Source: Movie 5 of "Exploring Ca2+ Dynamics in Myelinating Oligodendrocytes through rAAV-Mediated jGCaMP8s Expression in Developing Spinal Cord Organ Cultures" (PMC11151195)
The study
The authors build a viral vector (AAV, Olig001 capsid) that puts the calcium sensor jGCaMP8s under the myelin basic protein promoter, and use it to film calcium in myelinating oligodendrocytes in rat cell cultures and mouse spinal cord slices, with or without the sodium channel blocker TTX.

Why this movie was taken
It shows the later of two culture ages, day in vitro 21, in a mouse embryonic spinal cord slice infected a week earlier. The caption is shared with Movie 6, the TTX-treated recording; this file should be the one without TTX, but nothing in the frames confirms it. Single greyscale widefield panel, 40× objective; brightness reports jGCaMP8s, brighter when calcium rises. Cell bodies and processes are not labelled individually. Methods give a field of 680 × 680 µm and exposures of 0.5 to 2 s; there is no printed clock or scale bar, and the playback interval is not stated.

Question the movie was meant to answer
Does the calcium signal in the labelled cells change over time at this culture age, and if so where and how?

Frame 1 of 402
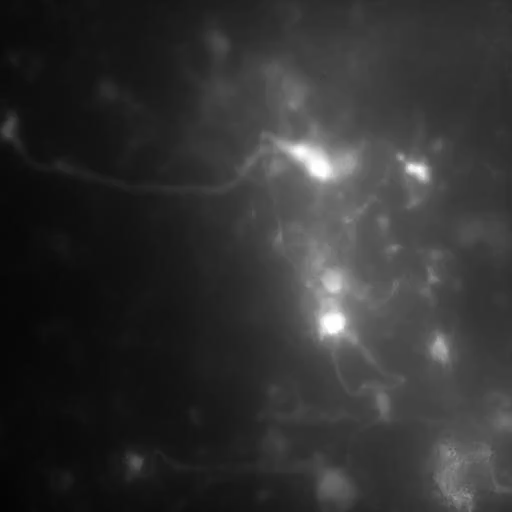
The labelled cells are probably oligodendrocytes, because the myelin basic protein promoter drives jGCaMP8s mainly in cells committed to making myelin. Such a cell sends processes from its soma to axons and wraps them in sheaths. Its cytosolic calcium is normally kept low by pumps, and rises when channels, exchangers or internal stores let calcium in. In other work, calcium transients in sheaths have been linked to sheath growth or retraction, some driven by axonal firing and some not. TTX, which silences sodium-dependent spikes, is the study's way of separating the two. This recording asks whether calcium still fluctuates at day 21, and whether it does so in somata, processes or both.

At the start, sensor signal is very uneven between cells. An elongated cell, a rounded one below it and a compact one beside the first are brightest, while a rounded neighbour is dimmer. The elongated cell appears to give off a long, smooth process, and the bright rounded cell has thinner, looping ones; whether any of these is a sheath cannot be told without a myelin or axon marker. Bright somata could mean high calcium, but also more sensor or simply thicker cytoplasm, so only change over time can reveal calcium activity. Haze from out-of-focus cells also blurs which processes belong to which soma.

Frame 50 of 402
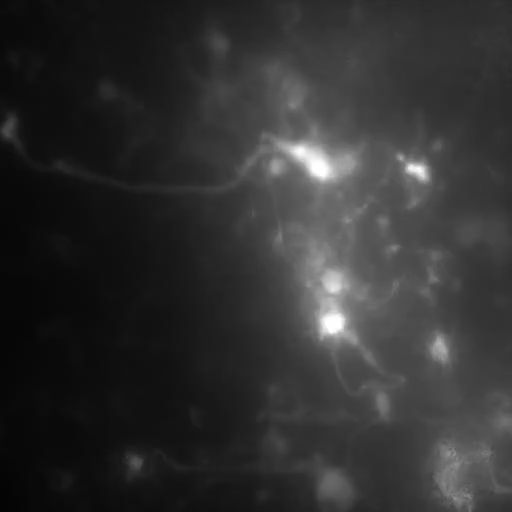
One small rounded body, tucked under the elongated cell where its long process begins, probably raises its calcium during this interval. It starts as a faint patch, climbs slowly from about frame 25 and then jumps within about ten frames to stand out as a distinct spot by frame 50, while the brightest somata around it hardly change. A shift of focus or sample movement should have altered its neighbours too, so calcium entry or release from stores confined to this compartment is the likelier explanation. It could be a separate small soma or a swelling of a process, and the frames do not show which. Nor do they show whether axonal firing triggered it.

A brief, complete transient also occurs. In the hazy tissue far below the rounded cells, a small spot on a faint process switches on at about frame 35, peaks near frame 41 and is gone by about frame 50, with no lasting change around it. A local calcium pulse, quickly cleared by pumps, fits this well.

The right-hand process of the bright rounded cell also gains a little near its soma, which may be a modest local rise. The bright somata stay nearly constant, although near-saturated signal could hide small transients there.

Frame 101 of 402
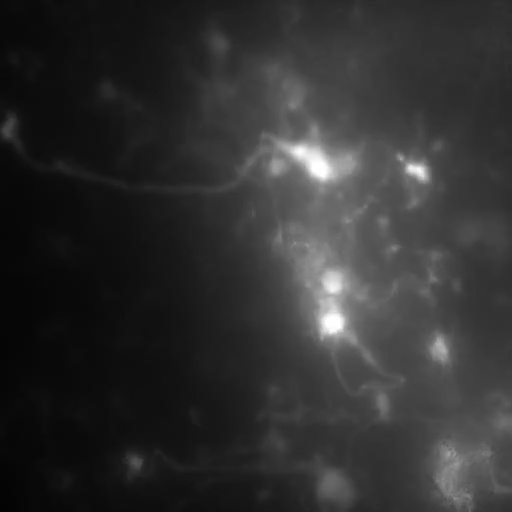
Calcium probably rises now in both a soma and fine processes. The upper, dimmer rounded cell brightens steadily, most clearly after about frame 75, while its lower neighbour and the elongated cell stay nearly level. A short process on the upper side of the elongated cell brightens over about ten frames around frame 78 and then stays up. In the hazy tissue just above the two rounded cells, a thin, curved element shows faintly by about frame 75 and is clear by frames 93 to 101, while the haze around it also brightens. The steadiness of the long process and the brightest somata argues against a general focus change, though a fine process shifting into the focal plane could still mimic a local rise.

The small body under the elongated cell behaves differently. Its burst peaks at about frame 51 and gives back roughly half of the jump by about frame 62, as expected when pumps clear a calcium pulse. It then climbs again, and by frame 101 it is about as bright as at the peak. A brief pulse therefore seems to ride on a slower rise in this compartment. Nothing shows that these separate changes share a trigger.

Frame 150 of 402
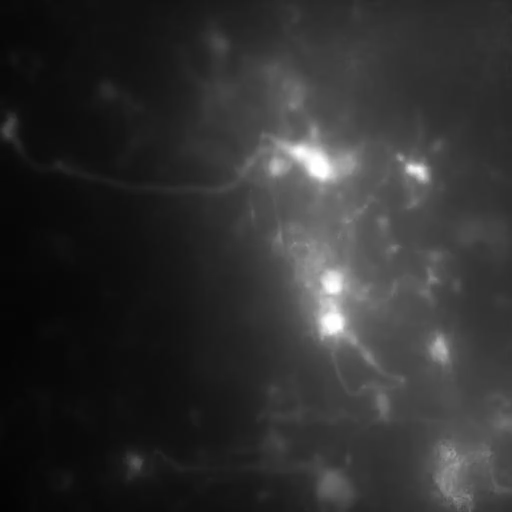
The dimmer of the two stacked rounded cells probably continues to raise its calcium: its slow gain carries on through about frame 125 and then levels off by frame 150, with its lower neighbour still brighter. The gain does not reverse, so it looks more like a shift in the balance between calcium entry and removal than a brief transient. The lower cell does not share it and stays about level. Its right-hand process gains a little signal along its length, which could be a modest rise there. A branched process farther to the right of the rounded cells, which had been dimming, also brightens from about frame 130.

The small body under the elongated cell keeps climbing. Fine strands below that body sharpen while the curved process to the right of the rounded cells fades. These opposite changes suggest slow focus drift or tissue movement, which weakens a purely calcium-based reading of the fine strands. It explains the upper soma less well, because light increases both over that cell and around it, instead of being gathered from a blurred rim into a sharper centre. The long process stays steady.

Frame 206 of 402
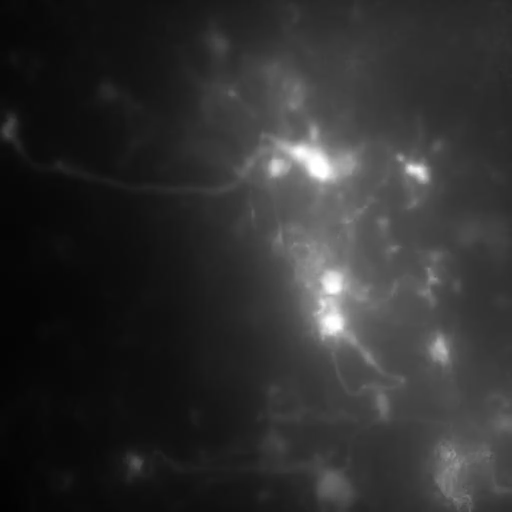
Calcium probably rises in several separate fine compartments while one bright soma declines. In the hazy tissue below the rounded cells, a short process beside a dim soma lights up abruptly at about frame 150 and fades by about frame 187, a local transient with recovery. Above the elongated cell, on the side of its long process, a small spot with a thin strand running toward that cell appears between frames 164 and 169 and remains visible. The short process on the elongated cell's upper side climbs to a second plateau between about frames 181 and 193. Between about frames 187 and 197 a crinkled structure lights up along the edge of the gap between the two rounded cells and stays bright to frame 206. It could be a folded process or membrane sheet of either cell, or of a third cell lying over them.

These changes begin within about ten frames, which favours local calcium entry or store release, since thin compartments need few ions to raise their concentration. Their different onset times argue against one shared, tissue-wide trigger. A process moving into focus remains possible for those that persist.

The lower rounded soma dims, chiefly around its rim between about frames 150 and 180, which could be falling calcium or a shift in focus. The upper rounded cell keeps its gain without rising clearly further, while the small body under the elongated cell continues upward.

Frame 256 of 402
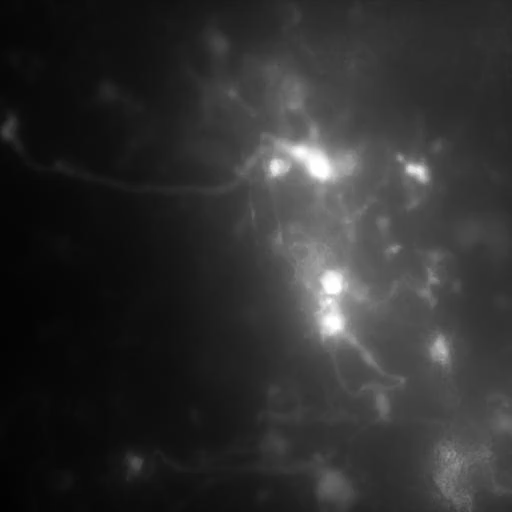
Calcium probably pulses in a fine process above the elongated cell: the spot and its attached strand brighten together between about frames 217 and 229 and partly fade by about frame 247. A faint patch at the upper edge of the hazy cluster above that cell flashes over the same frames, peaking near frame 229 and gone by about frame 240. The shared timing could mean a common input or one connected cell, but two events are too few to tell.

A small body to the right of the rounded cells rises from about frame 215, nears its plateau by about frame 230 and stays bright to frame 256. Neighbouring processes do not brighten with it, so a slow local calcium rise is likely. The short process on the elongated cell's upper side falls back from its second plateau, as a recovering transient would. The upper rounded soma and the small body under the elongated cell both gain further, so their slow rise continues.

The crinkled structure between the rounded cells changes into a compact spot by about frame 240, which calcium alone would not do; a small focus change or movement of a folded process is simpler. The abrupt crispness of fine strands across the whole field at frame 251 is a refresh of the compressed recording and reports neither calcium nor focus.

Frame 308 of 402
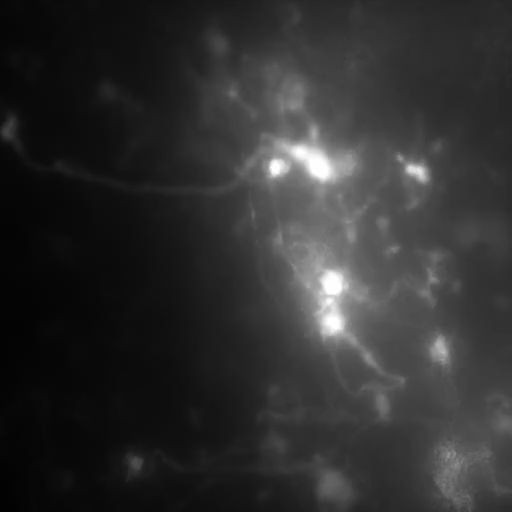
Calcium probably fluctuates in one short process segment below the elongated cell, on the side away from its long process. The segment starts to brighten after about frame 253, peaks near frame 271, dips, peaks again near frame 283, sinks partway by about frame 300 and is recovering slightly at frame 308. Repeated local entry or store release, partly cleared between pulses, fits this wavering better than a one-way drift into focus.

Above the elongated cell, a short strand beside a hazy cell body switches on between about frames 257 and 262, fades partly and stays above its earlier level. The spot and strand on that cell's long-process side rise to a higher plateau from about frame 265.

The small body to the right of the rounded cells falls gradually and by frame 308 is almost back to its earlier level. With its rise in the previous interval, this makes one slow, complete transient in a compartment whose neighbours do not follow it. The short process on the elongated cell's upper side climbs again between about frames 290 and 305, and the small body under that cell continues its rise and levels off by about frame 300. The upper rounded soma is now near the recording's ceiling, so further change there would be hidden.

Fine strands left of the rounded cells also lengthen into view, so slow drift still contributes. The long process hardly changes, and no wave travels between cells.

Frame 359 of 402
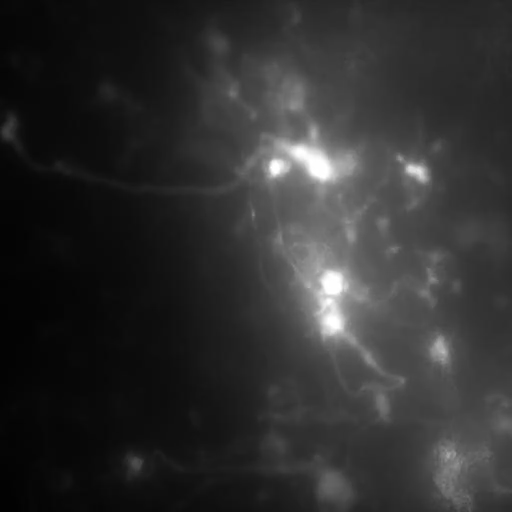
The largest labelled compartments hold a plateau through this interval: the small body under the elongated cell and the upper rounded soma stay at their raised level, and the elongated cell, the long process and the lower rounded cell's looping process change little. Calcium entry and removal may have come into a new balance in the two compartments that rose, although near-saturation could hide changes in the brightest somata.

Small local changes continue. The short strand beside the hazy cell body above the elongated cell brightens a second time, peaking near frames 337 to 349 and falling again by frame 359, so it looks like a second slow calcium pulse. A small bead on a fine strand left of the rounded cells steps up at about frame 353; a local calcium rise or a bead coming into focus would look the same. The short segment below the elongated cell recovers from its dip and stays bright.

Between the two rounded cells, a folded strand beside the compact spot gradually becomes distinct from about frame 325 and persists. It resembles the crinkled structure seen near frame 206, so a thin process or membrane fold is probably returning to focus, although a slow local calcium rise could contribute. No travelling wave appears.

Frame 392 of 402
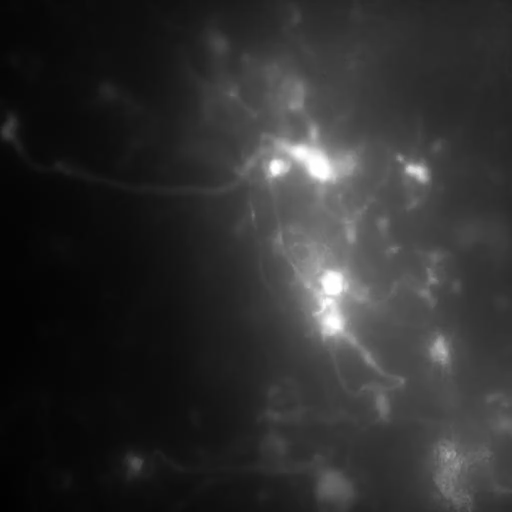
The somata show no clear calcium transient here, but fine compartments still change in opposite directions. Above the elongated cell, the small spot and its attached strand dim together, and the short strand beside the hazy cell body returns most of the way toward its level before it switched on. Falling calcium after a long elevation would explain both. The bead on the strand left of the rounded cells gives back part of its gain after about frame 370.

Other compartments switch on. In the hazy tissue far below the rounded cells, a spot on a faint process brightens from about frame 373 to 385 and stays up. Near the side of the slice far to the right of that process, a short curved process brightens between about frames 376 and 390. These onsets are local and neighbouring structures do not follow, so calcium rises are plausible.

The folded strand between the two rounded cells brightens and extends into a hooked process on their left side by about frames 381 to 392. Its outline changes along with its brightness, so focus drift or movement of the fold probably accounts for much of this.

The small body under the elongated cell slips slightly from its plateau, the upper rounded soma stays near the recording's ceiling, and the compact cell beside the elongated one ends clearly dimmer than it began. Nothing here establishes a role for axonal firing.

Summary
The labelled cells probably belong to the oligodendrocyte lineage, since the myelin basic protein promoter drives jGCaMP8s. Such cells keep cytosolic calcium low with pumps; entry through channels or release from stores raises it, sometimes in a single compartment.

Here the changes are slow and local. The small body under the elongated cell is barely visible at frame 1, distinct by frame 50, less sharp at 101, and bright and compact by 308. The upper rounded soma gains from about frame 125 and outshines its lower neighbour by 308. Both stay bright at 392, so sustained calcium elevation is possible. The elongated cell and its long process change little.

Fine strands, loops and the fold between the rounded cells change outline as well as brightness, especially between frames 150 and 392. Slow focus drift explains most of this, though cell movement may contribute. I saw no brief transient or travelling wave. Real durations are unknown because the frame interval is not stated.

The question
The movie answers partly. Sensor signal does change at this culture age: most convincingly in the small body (frames 1, 50, 206, 308) and the upper rounded soma (frames 101, 150, 206, 308), as slow gains that largely persist while nearby bright cells change less. Whether calcium caused them is not settled. Focus drift, tissue movement or sensor accumulation could produce similar gains, and frames 206, 308 and 392 show structures being redrawn. Near-saturation may hide changes in the brightest somata, and brief events could fall between the frames I examined. The movie alone cannot show whether axonal firing matters, because the matched TTX recording is absent.

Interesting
1. The upper rounded soma and the small body end much brighter than they began, without full recovery. This could mean sustained calcium loading, perhaps in stressed cells, or simply movement into focus. Confidence in calcium is low to moderate. Co-expressing a calcium-insensitive fluorophore and adding a viability dye would separate these.

2. The fold between the two rounded cells goes from crinkled (206) to a compact spot (308) to a hook (392). Its cell might be remodelling membrane, although drift is simpler. Confidence in remodelling is low. Repeated z-stacks with a membrane marker would show whether the fold truly moves.

3. The long process keeps almost the same course and signal while the small body beside its origin brightens. If that body belongs to the same cell, its calcium may be confined locally; it may equally be a separate cell. Confidence is low. Sparse labelling would establish continuity, myelin and axon staining would identify any sheath, and local calcium uncaging would test spread.

